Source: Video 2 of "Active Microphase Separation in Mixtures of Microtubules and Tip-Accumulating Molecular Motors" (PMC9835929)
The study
The authors mix purified, stabilised microtubules (bovine brain tubulin, GMPcPP) with human kinesin-4 (Kif4A), a motor that walks to microtubule plus ends and accumulates there. They vary the protein concentrations and a bundling polymer (PEG) and film how the material organises. There are no cells; ATP and an ATP regeneration system supply the energy.

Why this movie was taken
It belongs to the experiments in which tubulin is raised above 1 µM, without PEG. The file has only the caption "Video 2"; the exact concentrations are not given for it. It is a single low-magnification view of a long, thin sealed chamber (standard size 1.5 mm wide, about 0.1 mm high, 18 mm long). The signal is most likely the Alexa 647-labelled microtubules, shown with inverted contrast (darker means more fluorescence); kinesin does not appear as a separate colour. The paper does not identify the scattered dark spots and marks. Printed clock 0 to 65 min, 100 frames; scale bar 1000 µm.

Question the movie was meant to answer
How does the distribution of microtubules across the whole chamber change over time when kinesin-4 is active at this higher tubulin concentration?

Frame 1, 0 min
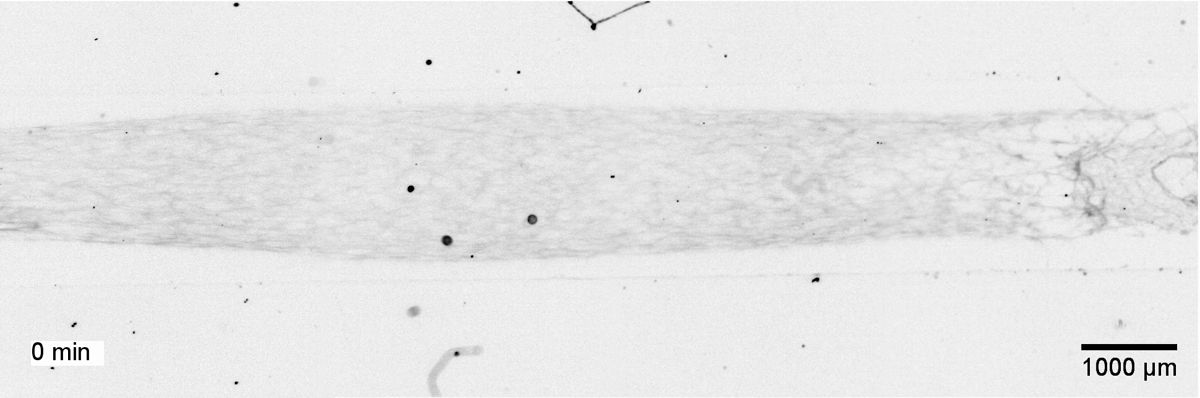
The system is a stripped-down cytoskeleton of stabilised microtubules and kinesin-4, powered by ATP and its regeneration system. GMPcPP holds microtubule length nearly fixed, so any change in density should come from transport and rearrangement rather than polymer growth or shrinkage. Kif4A walks to plus ends and accumulates there. Motor-rich tips can then capture neighbouring microtubules and draw plus ends together, which in other preparations makes asters. With more tubulin, those local links may percolate across the chamber, so that clustering at the tips adds up to stress on one connected network. The movie tests how that redistributes material over millimetres.

At clock zero the microtubules already form a continuous, faintly fibrous sheet, with strands running mostly along the channel, probably aligned by flow during loading, by early contraction, or both. The sheet's edges are sharp and lie inside the faint lines that are probably the chamber walls, with a wider gap toward the left end. The network has therefore probably started to pull inward before the recorded zero. Near the right end it is coarser: dense clumps and thick strands surround emptier gaps, suggesting local condensation or tearing. Motors are not visible, so their role is inferred.

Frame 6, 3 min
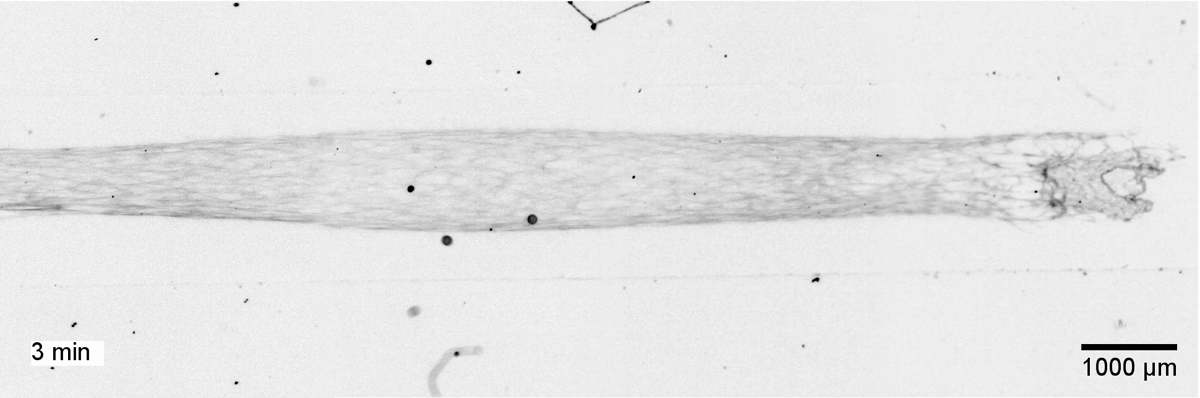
The microtubule network is contracting as one connected material. Near the middle it narrows steadily from about 1.6 to 1.1 mm, both edges drawing in while the chamber walls stay put, which supports contraction having begun before time zero. Its strands darken as a roughly conserved mass is packed into less area, most clearly along the edges.

Along the channel the pull is uneven. The ragged right end enters view and retracts by several hundred micrometres, largely keeping the shape of its large hole, so the links hold while that mesh shrinks. Specks near the right clump are carried left. The long middle instead moves right by about 200 µm almost as a block, with its specks keeping their spacing to within about 1%, so it thins without measurably shortening. Material therefore converges toward a region between the two. Large immobile spots, probably stuck to the glass, show the network sliding past rather than being anchored. Kif4A clustering plus ends throughout could explain the bulk contraction, each small shortening adding up across millimetres. Residual flow may contribute to the block-like drift, but flow alone would not easily draw in both edges and the free end.

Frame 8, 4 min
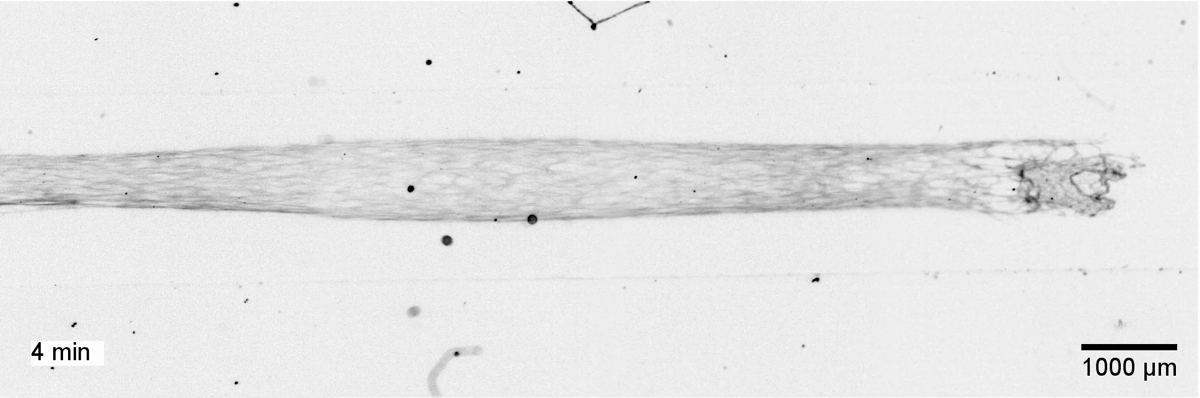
The network is shortening along its length, with each part moving according to how much contracting material lies between it and a still point. Embedded specks right of centre are almost motionless, while those farther left drift right, by up to about 200 µm at the far left. To the right, drift toward the still point rises from about 90 µm to 240 µm at the dense clump and 430 µm at the free tip. The tip's roughly 5 µm/s far exceeds the speed of a single sliding event: in other work, Kif4A alone slid microtubules at about 0.08 µm/s (PMC6200392). Many small shortenings adding up in series would account for the difference.

The contraction is uneven. The middle narrows from about 1.05 to 0.83 mm, near 20%, whereas the left half shortens only about 2–3% and the ragged right end about 12%. Probably the sides and tip are free to retract, while drag and tension along the long, channel-aligned network resist shortening inside. The clump and shrinking hole keep their arrangement, so links still hold, and the strands keep darkening as they pack.

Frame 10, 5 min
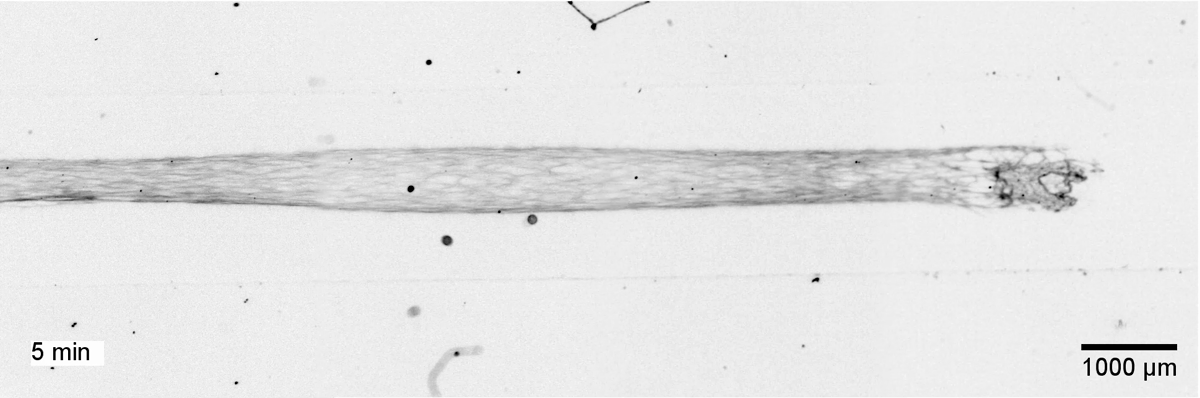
The network keeps contracting without visible relaxation or failure, so the plus-end clusters that probably pull it together are still working faster than packed microtubules can resist. The middle narrows from about 0.83 to 0.66 mm, again close to 20%, and the tip retracts another 430 µm or so at about 5 µm/s. The still region stays right of centre, with material entering from the far left drifting toward it by about 200 µm.

Lengthwise shortening grows toward the free end: about 3% in the left half, 5–7% right of the still region and approaching the clump, and 14% from the clump to the tip. The clump and its hole shrink in both directions, whereas the long body mainly thins. This supports drag and end-to-end tension, rather than weak motors, limiting lengthwise shortening. The sparse strands joining clump to body hold, so they probably carry load, and the lower edge has pulled clear of a stuck spot, showing little anchorage there.

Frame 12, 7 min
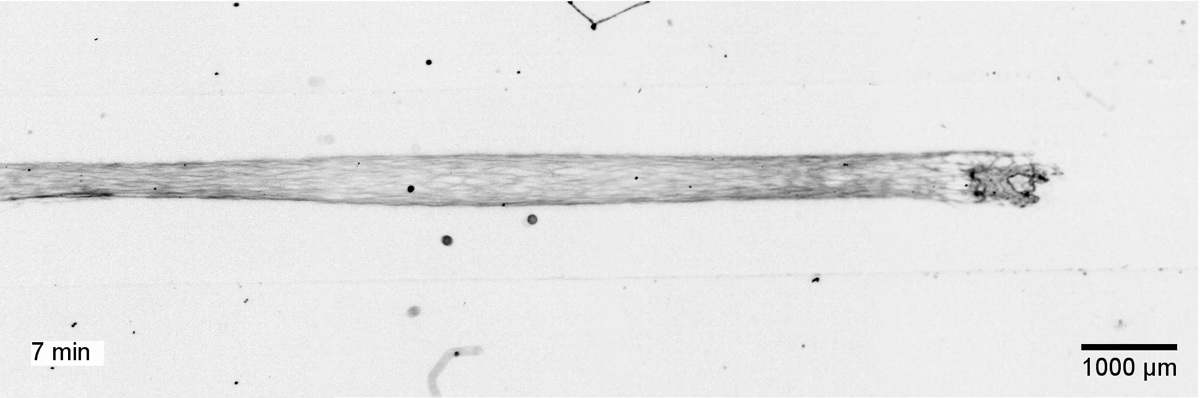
The microtubule network contracts at an almost constant fractional rate. The middle narrows from about 0.66 to 0.53 mm, the third successive loss of about 20% over similar intervals, so the edges move more slowly only because less width lies between them. Kif4A links are therefore probably still rearranging against viscous-like resistance, with no sign that crowding is halting them.

Lengthwise, the tip still retracts about 410 µm, at 5 µm/s. The still region holds right of centre, and specks at the far left move in by up to 230 µm. The left body shortens only about 3%, rising to 6–10% toward the clump and about 14% within it. The clump narrows by a similar 11–15%, so it shrinks almost evenly in both directions, whereas the long body mainly thins. This fits weaker drag and tension near a free end, although its less aligned strands could also contribute. The body behind the clump darkens, suggesting local packing, and the sparse linking strands still hold.

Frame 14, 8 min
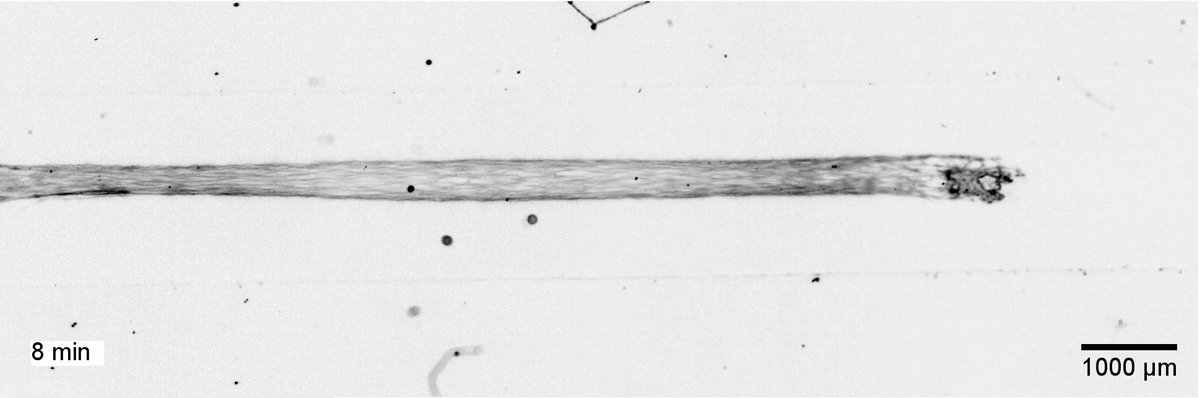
The microtubule network still contracts as one connected, viscous-like material. The middle loses another 20% or so of its width, from about 0.53 to 0.42 mm. The far-left body, already narrower and darker, thins slightly less, by roughly 15%. The Kif4A links therefore probably still set a fractional rate that depends only weakly on local width, and packing is not yet stalling them.

Lengthwise, the still region has not shifted. Specks at the far left advance about 200 µm toward it and the free tip retracts about 400 µm, still near 5 µm/s. Shortening is about 3–4% in the left body, 5–10% toward the clump and about 15% within it. The clump keeps its hole, and the strand above is drawn closer as the gaps between them shrink, so those sparse strands probably transmit tension. The clump end narrows less than the body and is now slightly the wider, perhaps because its less aligned microtubules put more of the contraction into shortening.

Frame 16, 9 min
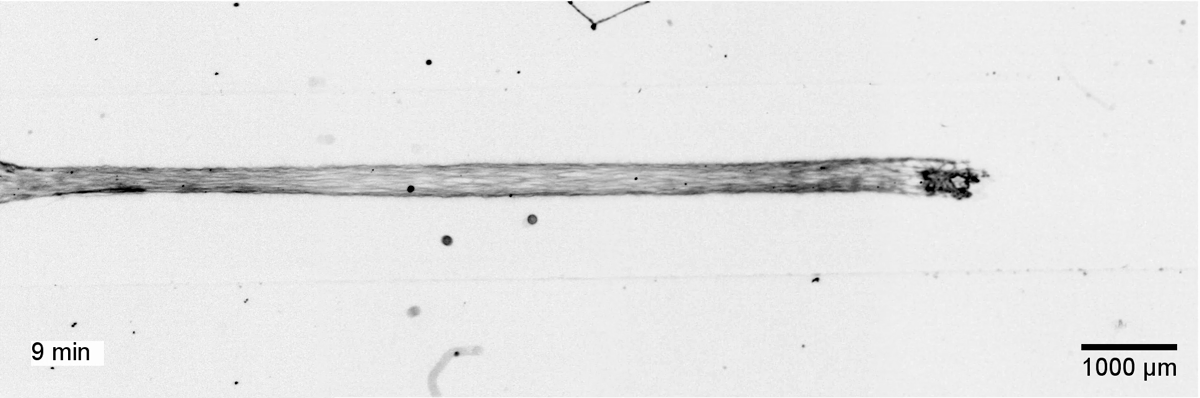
The microtubule network keeps contracting at its near-constant fractional rate. The middle loses close to another 20% of its width (about 0.42 to 0.34 mm) while the strands darken, so packing is not yet visibly stalling the probable Kif4A links.

Lengthwise, the still region stays right of centre. Shortening is again about 4% in the left body, 5–9% toward the clump and about 16% within it. The tip retracts about 370 µm, slightly less than before. Because the fractional shortening has not weakened, the tip probably slows because less material remains to contract behind it, rather than because the motors are failing. The clump darkens and its hole shrinks, and the sparse linking strands still hold.

At the far left, material moving in at up to about 210 µm brings a wider, splayed stretch with dark edge strands into view. It may be an approach to the network's other end or a less narrowed region; which one is not yet clear.

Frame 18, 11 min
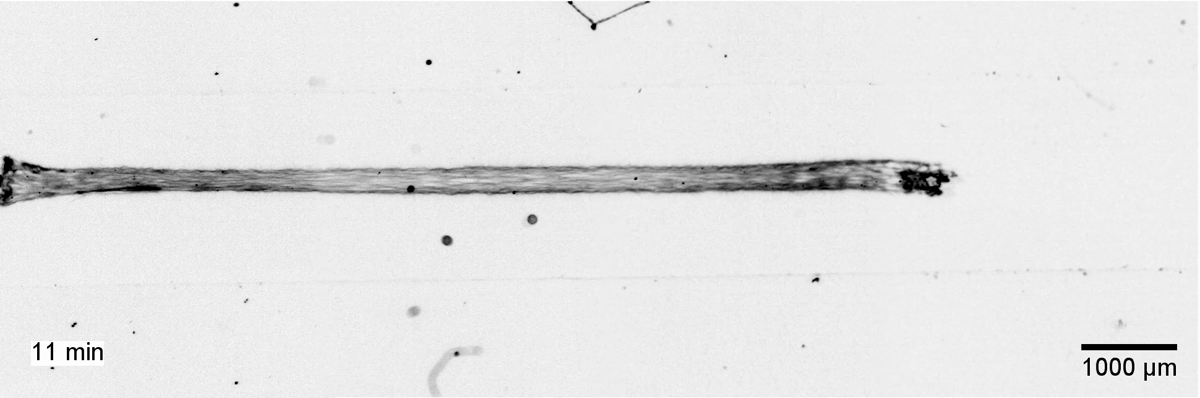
The microtubule network is pulling in from both directions, and its left part now shows an end-like structure. A dense, dark clump about 0.5 mm wide enters there behind the splayed strands, resembling the clump at the right tip. This favours the other end over a merely less narrowed stretch, although its outer edge is not yet in view. Material there advances about 200 µm toward the still region, which holds right of centre. Weaker drag and tension near both ends probably let Kif4A-linked microtubules condense there into clumps, while the aligned body between them mainly thins.

The right tip retracts about 350 µm, continuing its slight slowing (near 4.5 µm/s). The clump still shortens by about 16% and its hole shrinks, again pointing to less contracting length rather than motor failure. The left body shortens by 4–5% as before. The middle narrows from about 0.34 to 0.28 mm, perhaps slightly less than the earlier 20%, but the difference is too close to measurement error to show crowding resistance.

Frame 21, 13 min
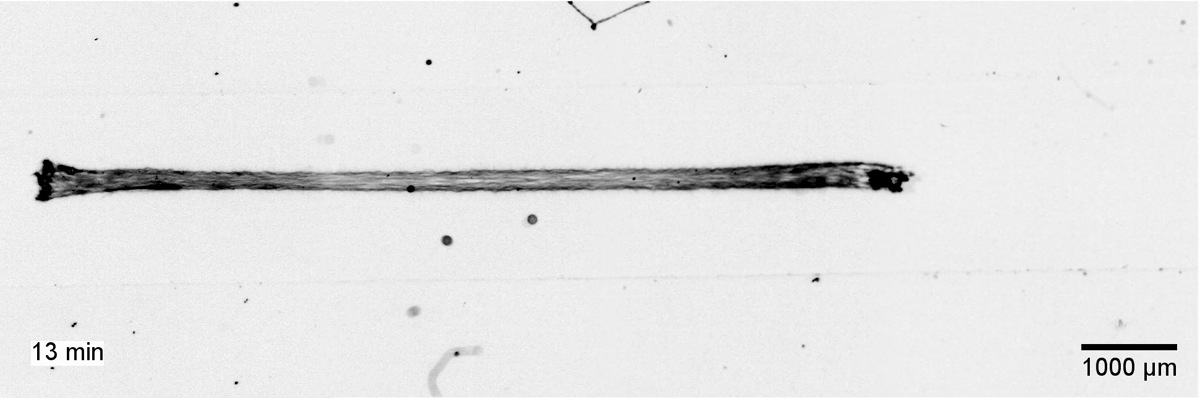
The microtubule network now proves to be one free-standing piece, contracting from both ends. The left clump's ragged outer edge comes into view with clear background behind it, confirming it as the other end. Kif4A links probably still carry tension along roughly 9 mm of network, with no large pieces left behind.

The left end moves in about 390 µm and the right tip retracts about 450 µm over this longer interval (roughly 3.3 and 3.8 µm/s). The still region lies between them, right of centre. The stretch behind the left clump shortens about 12%, against only 4% in the neighbouring long body, while the right clump shortens nearly 20% and its hole almost closes. Similar behaviour at both ends strengthens the idea that low drag and tension there favour lengthwise condensation.

The middle thins from about 0.28 to 0.22 mm, perhaps less than the earlier rate predicts. Crowding may be beginning to resist, but the difference remains near measurement error.

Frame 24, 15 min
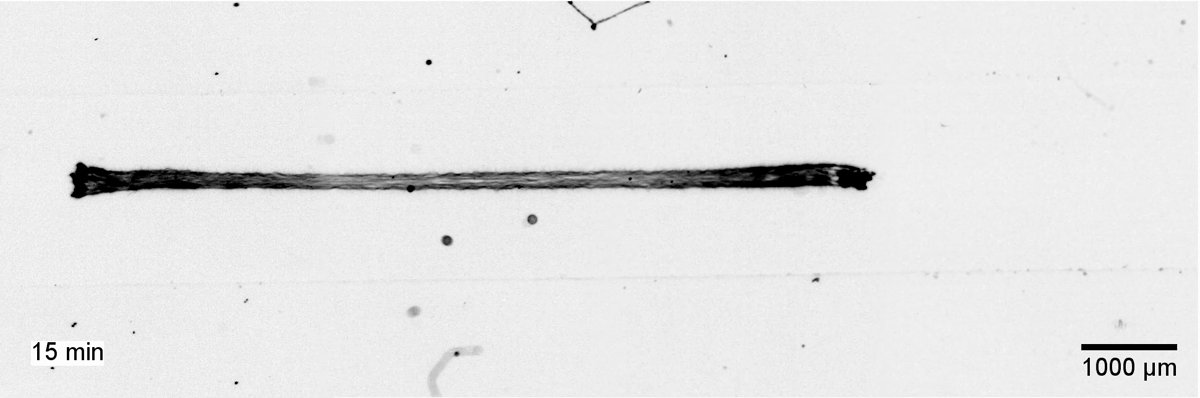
The microtubule network is still shortening from both ends, but it now thins more slowly, so crowding probably is starting to resist the Kif4A-linked contraction sideways. The middle narrows from about 0.22 to 0.18 mm; its earlier fractional rate would have taken it to about 0.16 mm. The already dense body behind the left clump loses only around 5% of its width. This strengthens the earlier, tentative hint of resistance, although widths remain near measurement error.

Lengthwise contraction persists. The ends move in by about 380 µm (left) and 400 µm (right), cutting total length about 8–9%, to 8.3 mm. The outermost 1.2 mm at the left shortens about 15%, the neighbouring body about 6% and the central stretch only about 3%; the right clump also shortens about 15%. Microtubules therefore concentrate toward both ends, where the network darkens most, while the middle stays paler. The right clump closes on the body, its linking strands still holding.

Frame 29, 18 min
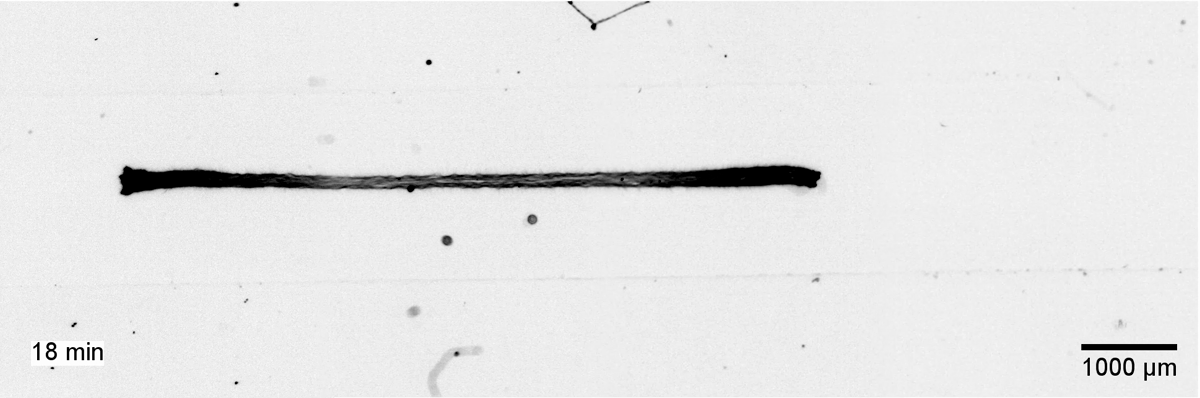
The microtubule network is still contracting steadily, and its ends are compacting into continuous masses. The gaps between strands in the left clump fill in from its outer end, while the right clump's last gaps close and it fuses with the body. The sparse linking strands were therefore drawn in rather than snapped. Both dense ends now look nearly uniform, but the display is probably saturated there, so further packing would be hidden.

The ends move in by about 500 µm (left) and 570 µm (right), cutting length about 13%, to 7.3 mm. At under 3 µm/s they are slower, but the fractional shortening is close to before, so Kif4A activity need not be fading. The right third shortens nearly 20%, against about 10% for the rest.

The dense body behind the left clump barely narrows while it shortens, strengthening the case for sideways crowding. The paler middle still thins, to roughly 0.14 mm, and keeps visible strands, so it probably retains room to pack.

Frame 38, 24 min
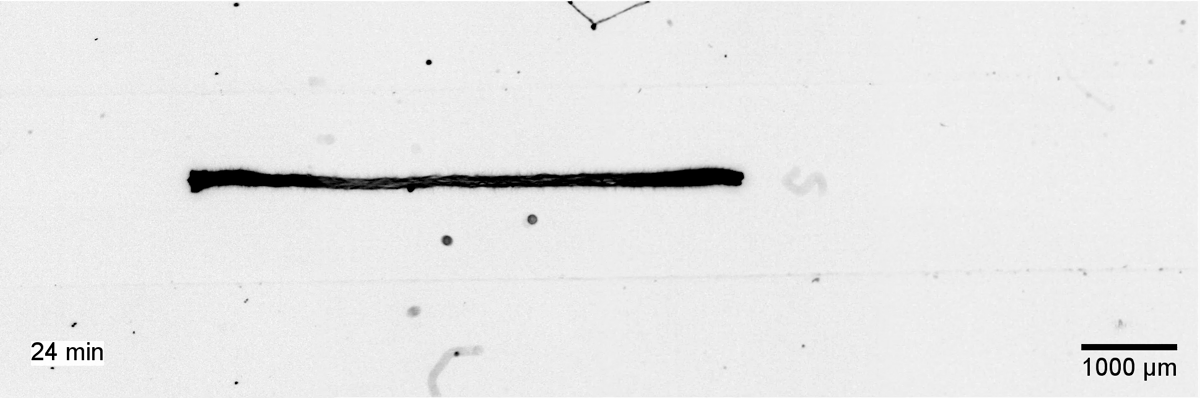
The microtubule network is shortening as an increasingly solid, nearly straight bar, and lengthwise contraction now accounts for most of its change. Length falls about 20%, from 7.3 to 5.8 mm, at a steady fractional rate near 4% per minute. The ends slow to about 2 µm/s, mainly because less material remains to contract between them. Kif4A links are probably still rearranging throughout, with no sign yet of a stall.

The paler middle darkens while narrowing only slightly, so it now packs chiefly by shortening, although its visible strands show some room left. The left end keeps its flare and bulge but shortens by roughly 30% and narrows by only about 10–15%, fitting sideways crowding. The bar bows by no more than about 40 µm over nearly 6 mm and does not break, which suggests it stays under its own tension. The strands inside it look wavy, so some may be crumpling as the network shortens around them. A faint fringe of short bristles begins to show along both edges, perhaps microtubules at the surface turning outward.

The faint mark uncovered beyond the right tip stays put and resembles marks outside the channel, so it is probably not torn-off network.

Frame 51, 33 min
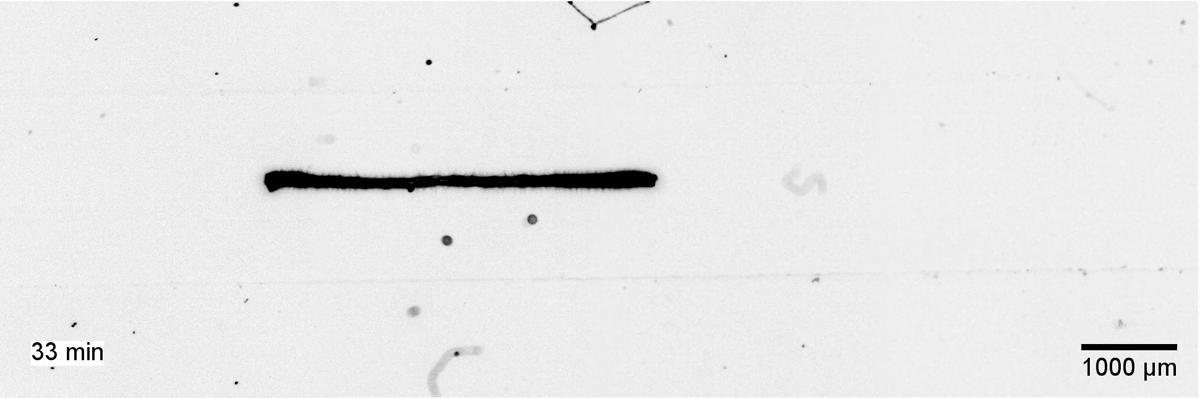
The microtubule network is still shortening at an undiminished rate, and its sideways contraction has nearly stopped. Length falls about 29%, from 5.8 to 4.1 mm, at a steady 4% or so per minute. The ends move in at only about 1.6 and 1.7 µm/s, as expected from a shorter bar. ATP and active Kif4A links are therefore probably not yet limiting.

The middle holds its width at roughly 0.13 mm while its strand gaps fill in, leaving only a small pale gap near the centre. The right end also barely narrows. Microtubules are therefore packing mainly by end-to-end shortening, although saturation hides the final density and the bar's height is unseen.

The fringe of short, fairly regular bristles becomes clearer along both long edges, standing nearly perpendicular to the bar. In another of the paper's films, with kinesin and tubulin shown separately, a contracting aligned network develops a kinesin-rich interior while tubulin-rich spikes turn outward from its surface. The bristles here are probably the same kind of surface layer, with plus ends held inside by Kif4A and the other ends pointing out. Bundles simply buckled outward remain possible, because this view shows neither motor nor polarity.

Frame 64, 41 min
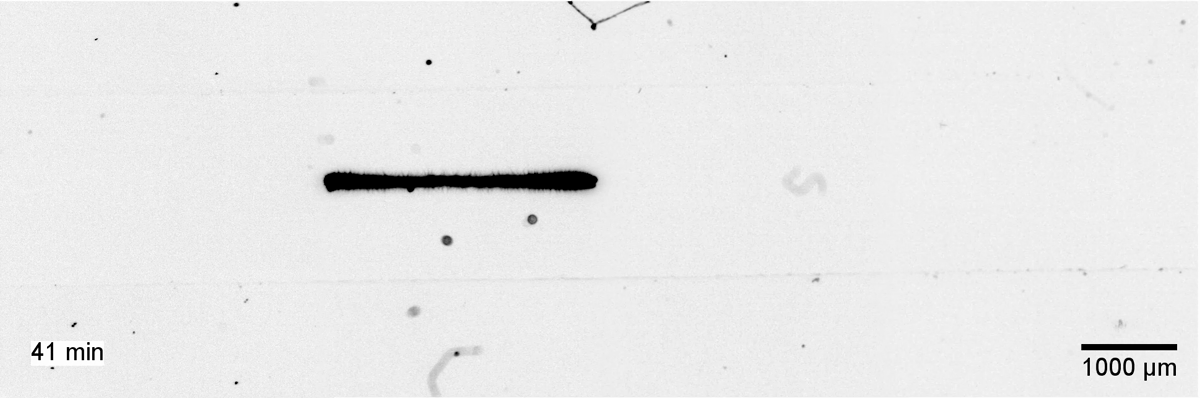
The microtubule bar keeps contracting along its length at the same fractional rate, about 4% per minute and evenly through the interval, falling about 30% from 4.1 to 2.9 mm. Both ends move in at roughly 1.2 µm/s, slower only because less contracting material lies between them. Kif4A links therefore probably still have ATP and room to rearrange.

The bar has stopped narrowing and begins to look wider, by about 10% both in the middle (about 0.13 to 0.14 mm) and at the right end, though brighter saturated edges could exaggerate this. Its slight bow straightens, consistent with tension along it, and the last pale gap near the centre closes early on. The bar's visible area still falls by nearly a quarter. Either fluid is squeezed out as microtubules pack or the bar grows in unseen height. Another of the paper's films shows a contracting network thickening as it narrows, so height could take up some of the loss.

The bristles persist along both edges, so the process orienting them has not reversed. The bump on the lower edge stays put while the left end advances toward it, so it is probably a spot stuck to the glass, past which the network slides.

